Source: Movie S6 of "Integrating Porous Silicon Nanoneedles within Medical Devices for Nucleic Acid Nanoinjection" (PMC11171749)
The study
The authors make arrays of vertical porous silicon nanoneedles (patterned at 2 µm pitch) on silicon wafers and transfer them onto other materials, such as the clear elastomer PDMS, hydrogels, bandages and contact lenses, for delivering nucleic acids to cells and tissues.

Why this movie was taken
Nanoneedles on silicon wafers are opaque; on PDMS they can be made transparent, so cells can be filmed on them. Primary human dermal fibroblasts were cultured on nanoneedles over PDMS and imaged live in bright field, a single grey panel with no fluorescent marker. Companion movies show the fluorescence view and a flat PDMS control. The printed clock runs from 0 hour to 36 hours over 37 frames, so about one frame per hour if evenly spaced. Scale bar 100 µm. Long dark lines cross the field; the paper does not say what they are.

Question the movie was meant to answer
How do fibroblasts look and behave over time on a nanoneedle surface?

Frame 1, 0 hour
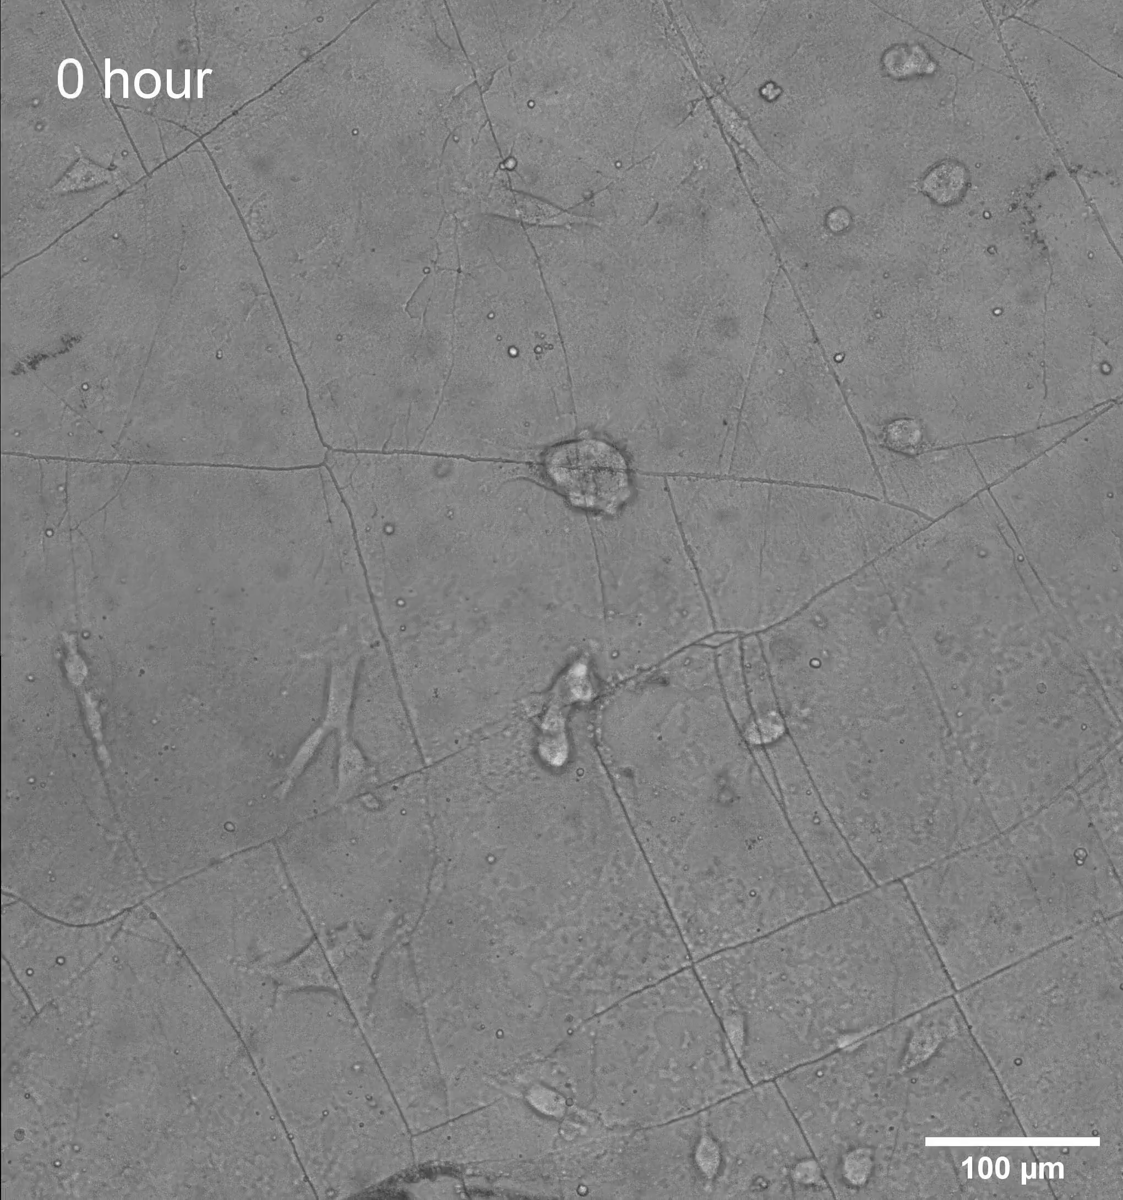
Primary dermal fibroblasts, the connective-tissue cells that make and pull on skin matrix, are settling as a sparse culture on nanoneedle-bearing PDMS. On other substrates, fibroblasts attach through integrins, push out actin-driven lamellipodia, build focal adhesions and use myosin tension to become long, polarised and motile. Needles at 2 µm pitch replace a continuous floor with tips and the gaps between them, so the film asks whether these cells can still anchor, spread, migrate and survive for 36 hours.

The population is at mixed stages of adhesion. Several cells remain compact and rounded, with little visible attached margin, while others are already thin and spindle-shaped or have extended several arms. Left of centre, what looks like one branched cell is a long spindle overlapping a smaller cell: in the companion fluorescence film of this same field only the smaller one carries clear label. Such spreading takes time, so the clock's zero probably falls after seeding. The bulky body at the centre, about 50 µm across, may be a cell cluster or one large, contracted cell; thin processes reach from its left edge along the surface.

The dark lines continue beneath that body and form a network far larger than any cell, so they probably belong to the substrate, perhaps as cracks or folds from transfer. Whether they guide cells cannot be judged yet. Rounded cells could be attaching late, preparing to divide or dying; only time will separate these.

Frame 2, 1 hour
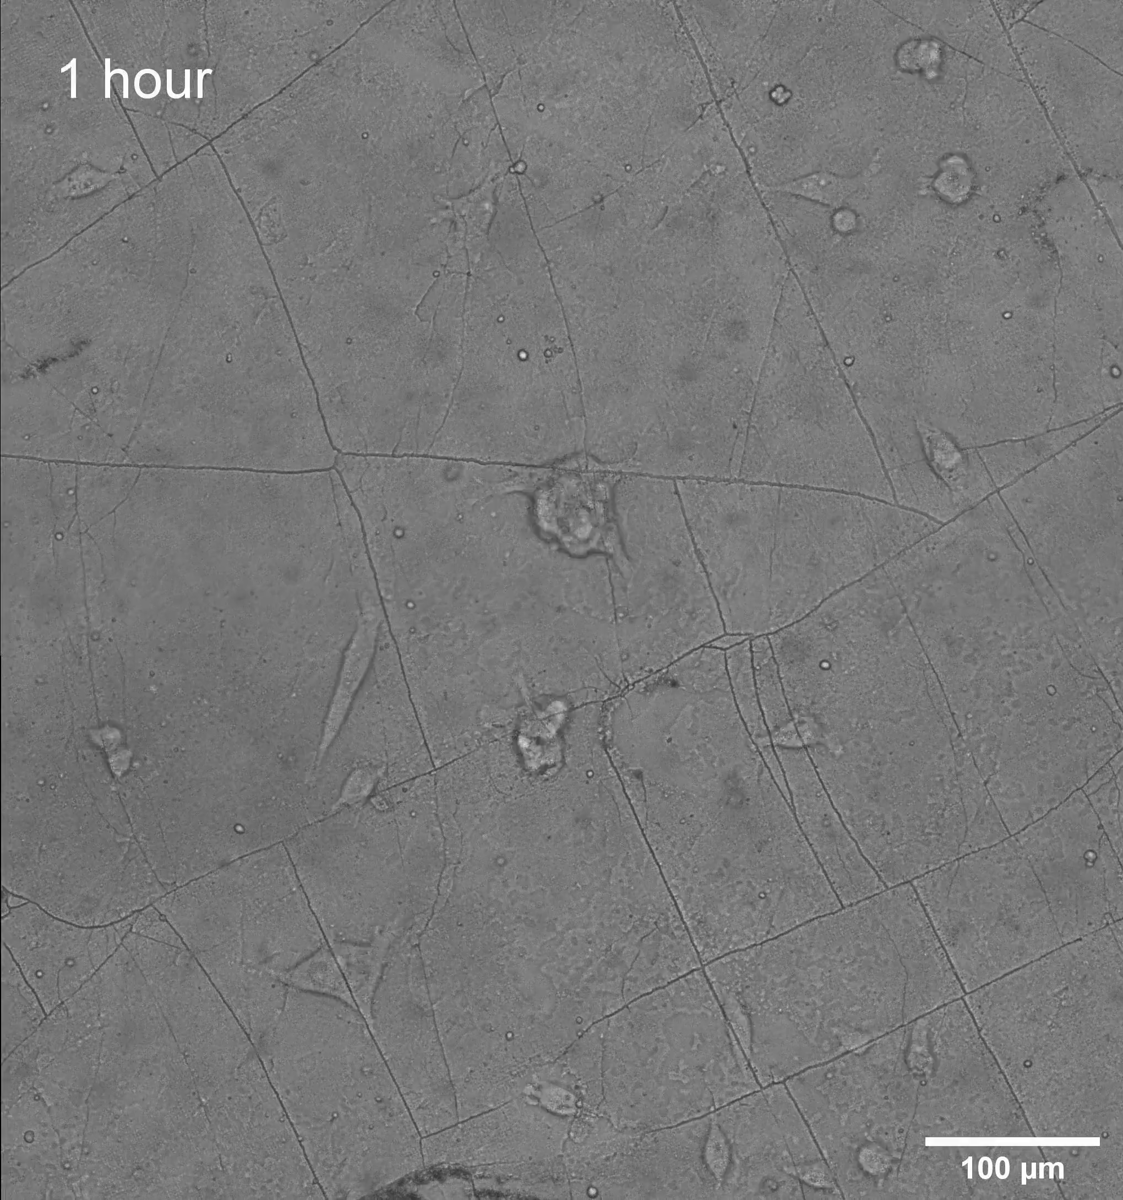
The fibroblasts are gripping the surface and pulling on it, so within an hour several change shape. The rounded cell beside the right-hand line junction has stretched into a teardrop and shifted roughly 20 µm, and the rounded cell on the parallel lines has flattened and grown pointed ends. Both were therefore alive and still spreading, probably by actin-driven protrusion anchored through integrins. The large central body has moved about 20 µm off its line and sent out new processes, so it is living and adherent, though one cell or several remains unclear.

Other cells pull in: the long pair at far left has shortened into two rounded lobes, perhaps through myosin-driven retraction after adhesions let go. The small sphere at upper right has not spread.

The overlapping cells left of centre have slid apart into a spindle and a separate compact cell. The lines keep their pattern while cells leave them, which supports a substrate origin and shows that they do not trap cells.

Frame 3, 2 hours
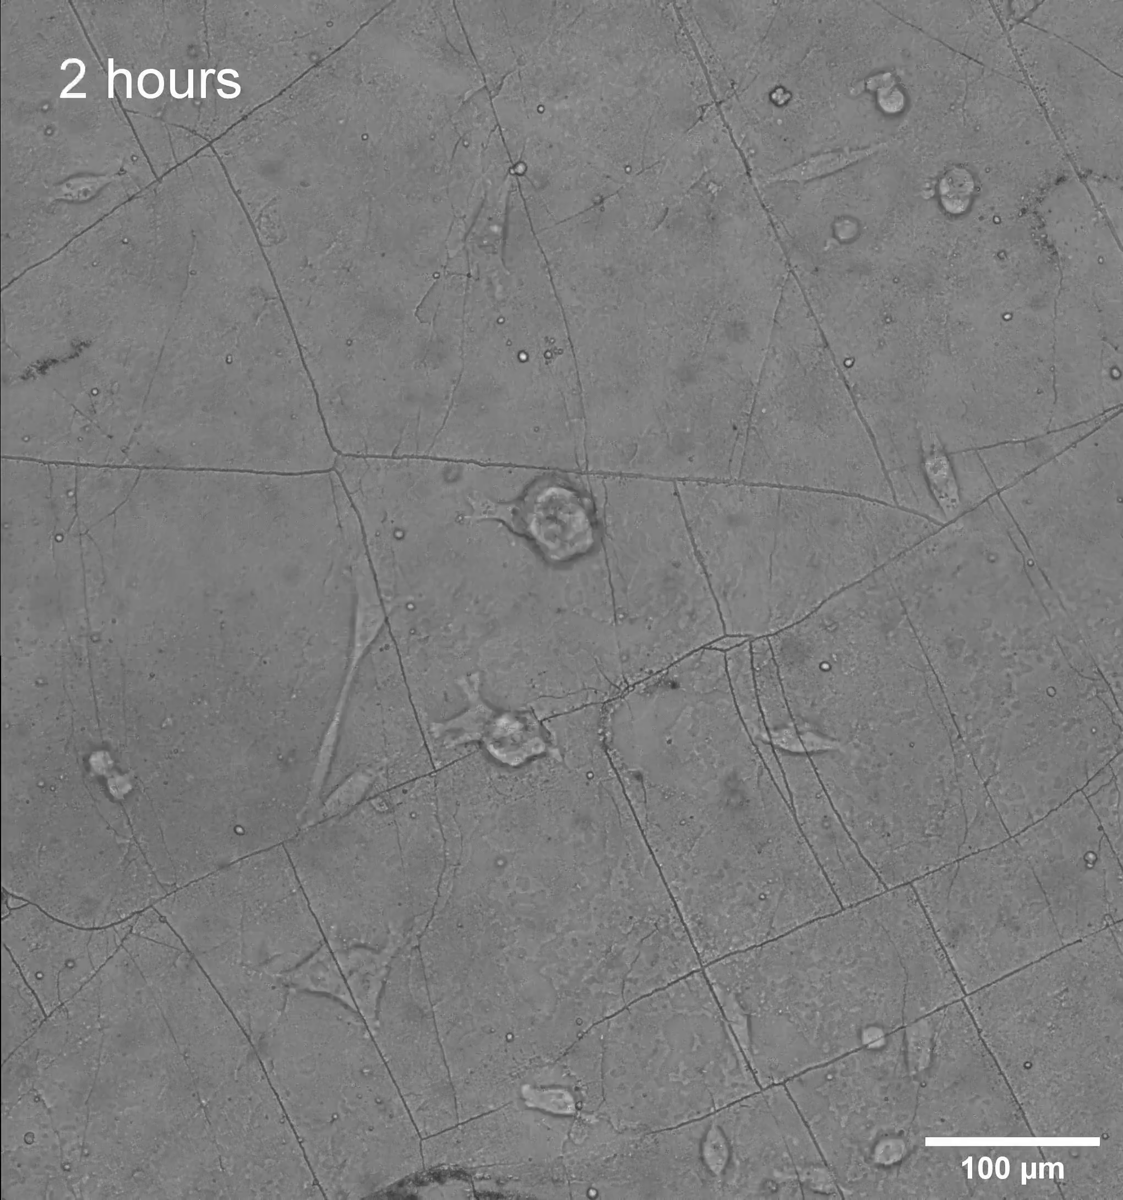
The fibroblasts are polarising: protrusion is concentrating on one side while other edges let go. The compact clump below centre has pushed two broad, blunt arms up and left, each roughly 20–30 µm long, and its bulk has shifted the same way, as expected if actin-driven arms find anchorage and myosin pulls the body after them. The large central body has lost its lower-right process and rounded up, keeping one forked arm on the left; whether it will follow that arm is still open.

The spindle left of centre has stretched to nearly 150 µm, its middle thinned between a wide upper end, now touching a line, and an anchored lower end. Both ends must be gripping well enough to bear tension.

Spreading remains reversible. A flat cell at lower right appears to have rounded up, while the small upper-right sphere now shows a short projection, perhaps its first attempt to spread. No division is visible.

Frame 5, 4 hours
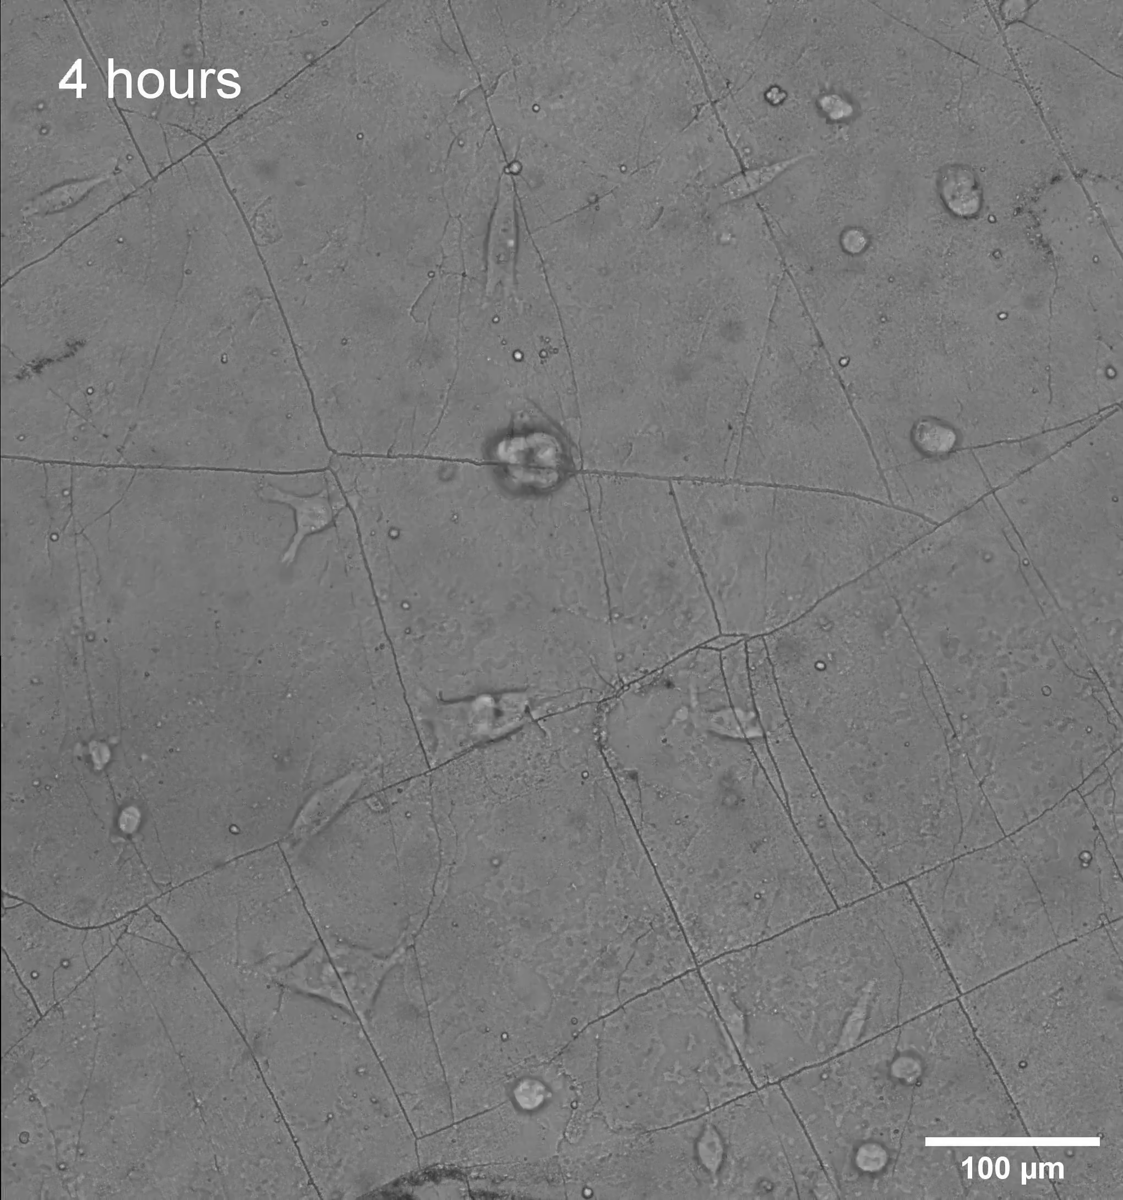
The fibroblasts are now migrating, in cycles of protrusion, grip and rear release. The stretched spindle left of centre shows the full sequence: its body advances toward the line junction while the lower end thins to a tail, then the tail detaches and the cell shortens into a three-armed form, roughly 60 µm on. That anchored lower end was therefore its rear. Probably myosin tension pulled the body forward and helped break the old adhesions.

The clump below centre has spread from its arms into a sheet with a raised middle. The large central body fanned out on its left, then withdrew those arms and moved up onto the line, so protrusion alone did not set its course.

Other cells switch shape hourly: the one on the parallel lines rounds, then respreads further left, while several spindles become spheres. The far-left pair has separated into two bodies. Two lobes were already distinct at the start, in bright field and in the companion fluorescence, so these are neighbours parting rather than a division. The upper-right sphere's projection is gone, so it has not spread.

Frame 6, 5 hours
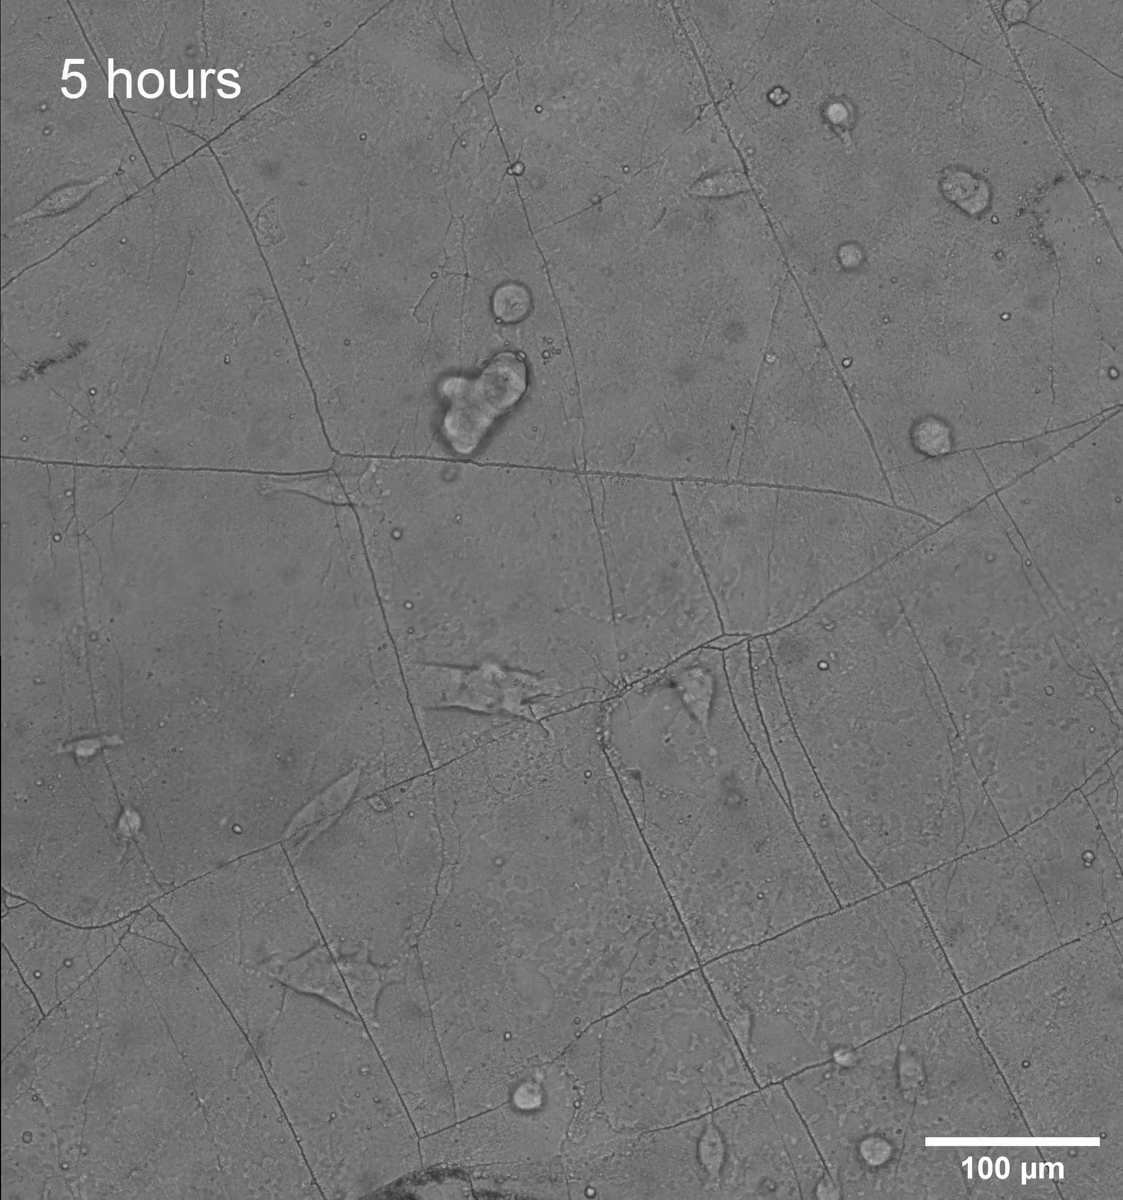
The large central body now looks like a cluster of several fibroblasts moving together. It has left the line, shifted about 40 µm up and to the left, and opened into at least three bulges, the larger ones about as wide as the single rounded cell nearby. That favours the cluster reading, though one large, blebbing cell is not excluded. Its cells probably grip one another more firmly than the needles, so the group stays heaped.

That neighbour was a long spindle an hour ago. It has drawn into a smooth sphere, about 23 µm across, near its former lower end. It may be rounding for mitosis or may simply have lost its anchorage; two daughters next would settle it.

Elsewhere grip is holding. The three-armed cell has withdrawn its lower arm and stretched across the line junction, the sheet below centre has pulled taut between firm edges, and the cell on the parallel lines has crawled off them, trailing a tail. One far-left sphere has respread, so its rounding was reversible.

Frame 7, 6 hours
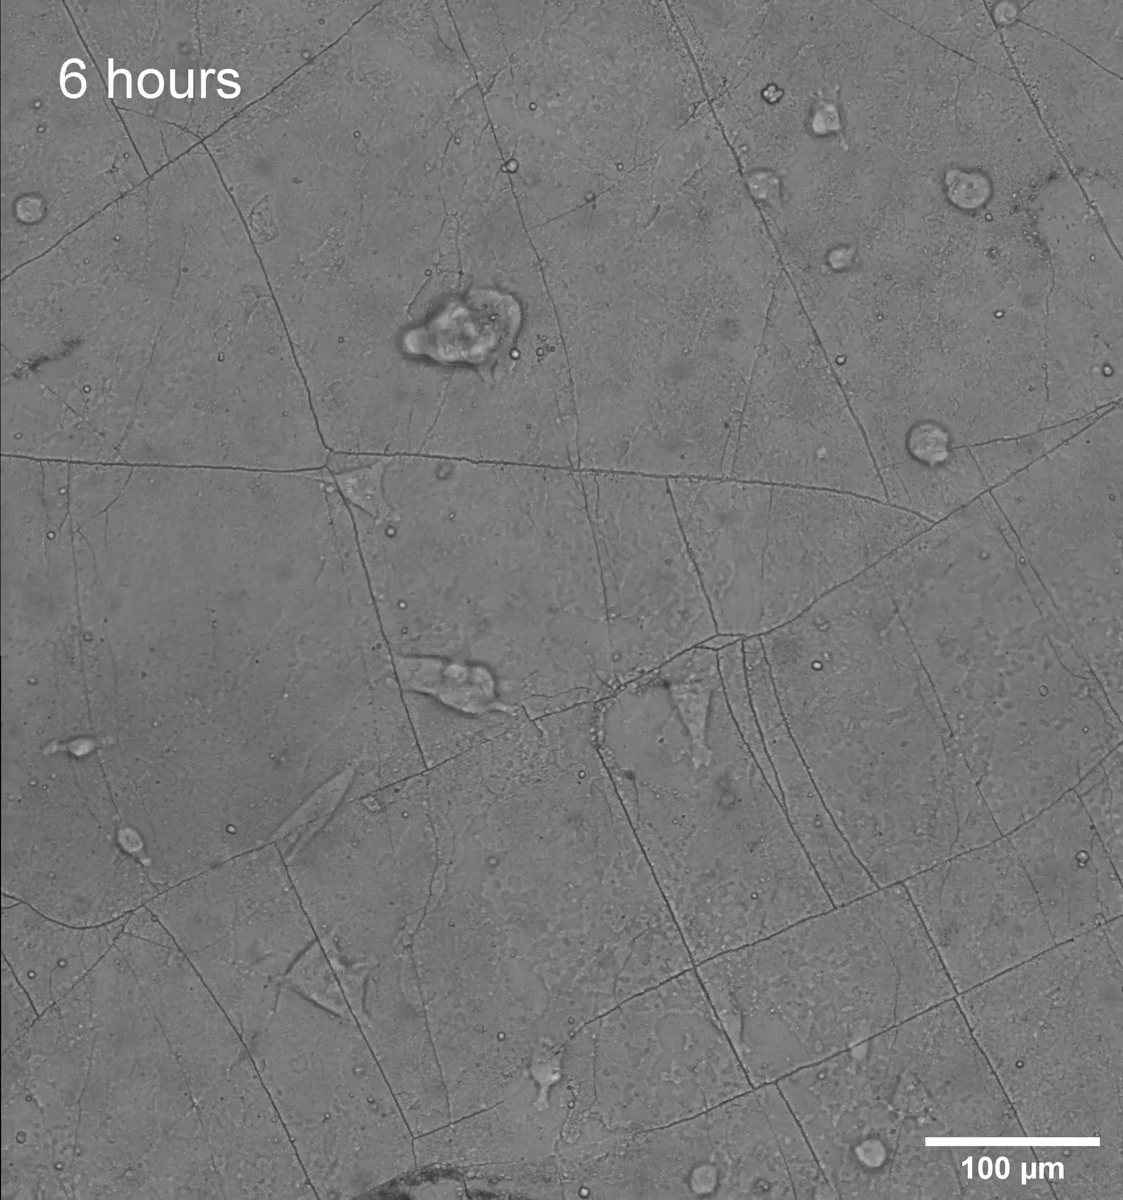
The large cluster has probably taken in its rounded neighbour. That sphere is gone from its spot, no daughter pair lies nearby, and the cluster, having moved about 40 µm toward it, now fills the space with a broad, flattening lobe. Joining therefore looks likelier than mitosis, although division or respreading within the clump could be hidden. Fine strands along its lower edge may be retraction fibres, left where adhesions still hold behind the moving mass.

Two spread fibroblasts have become clearly front-to-rear polarised. The cell at the line junction has pulled in its long left arm and fanned out to the right, probably by a lamellipodium with myosin drawing in the rear. The sheet below centre has drawn in its right side to a thin tail and advanced left onto a line; its two humps suggest it could be two cells.

Rounding still goes both ways: the far-upper-left spindle is now a sphere, while a sphere near the bottom has extended a tail.

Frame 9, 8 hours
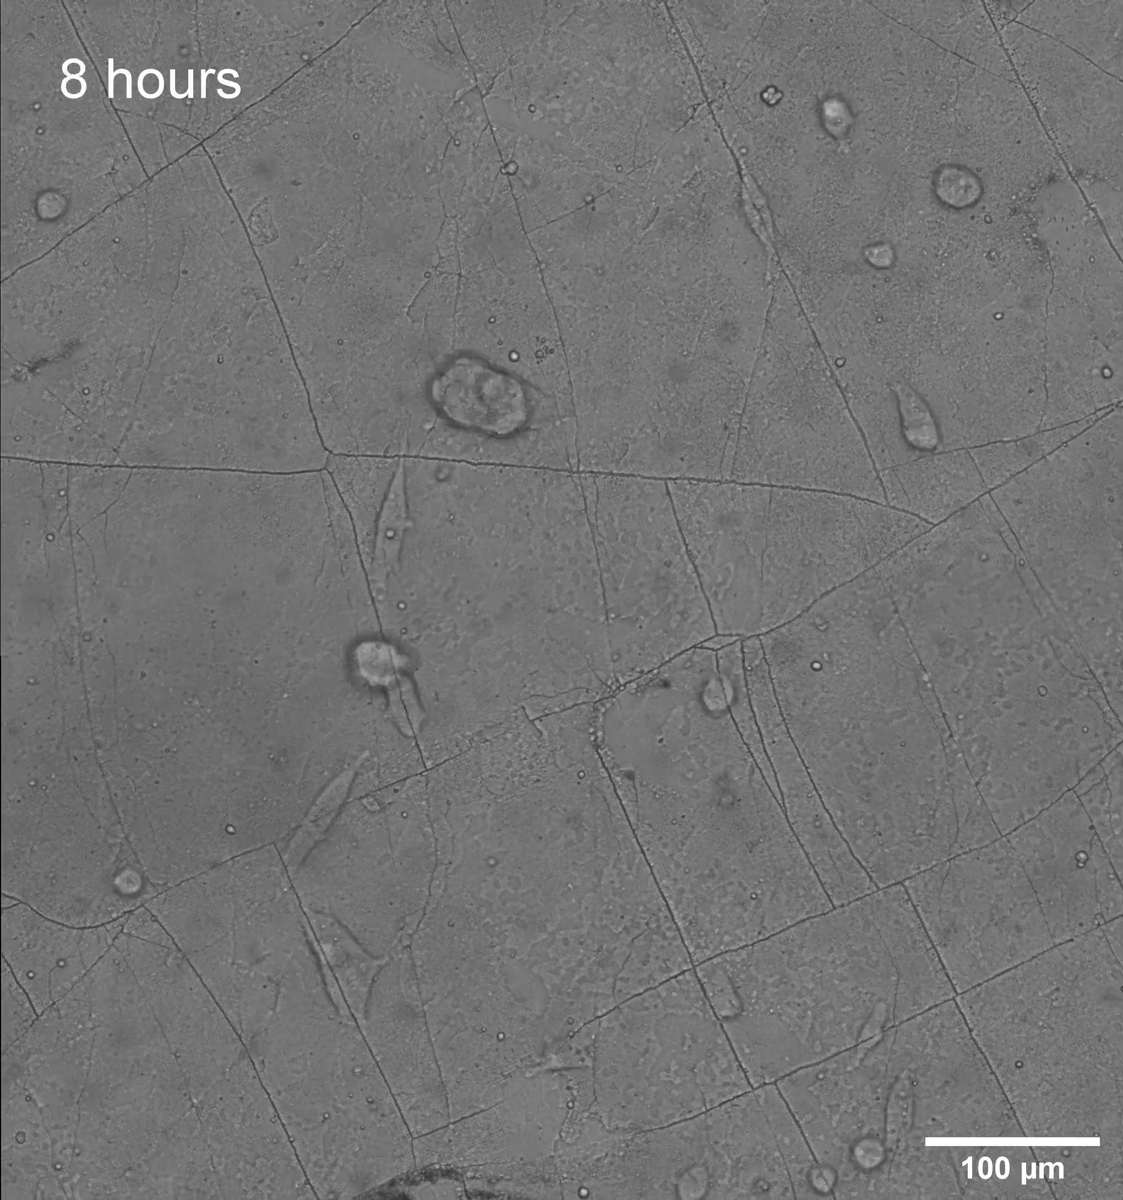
The cluster can throw out a protrusion but cannot yet hold it. At 7 hours it spread a broad, thin sheet upward, away from its heaped body; by 8 hours the sheet is gone and the mass has rounded up about 25 µm lower, opposite to the protrusion. Probably the sheet's adhesions gave way under myosin tension while cell–cell contacts held.

The sheet below centre balled up onto the line, then reopened as a round body beside a flat, spread one. This favours my two-cell reading; a division is possible, though the parts are unequal.

The fan-shaped cell at the junction has given up its rightward front and become a spindle gliding downward, so polarity resets within an hour. The flat upper-right cell has elongated along a line, a first hint of guidance, but the cell on the parallel lines has rounded up there. At far left, only one body of the pair remains; the other was crawling outward through 7 hours and has probably left the field.

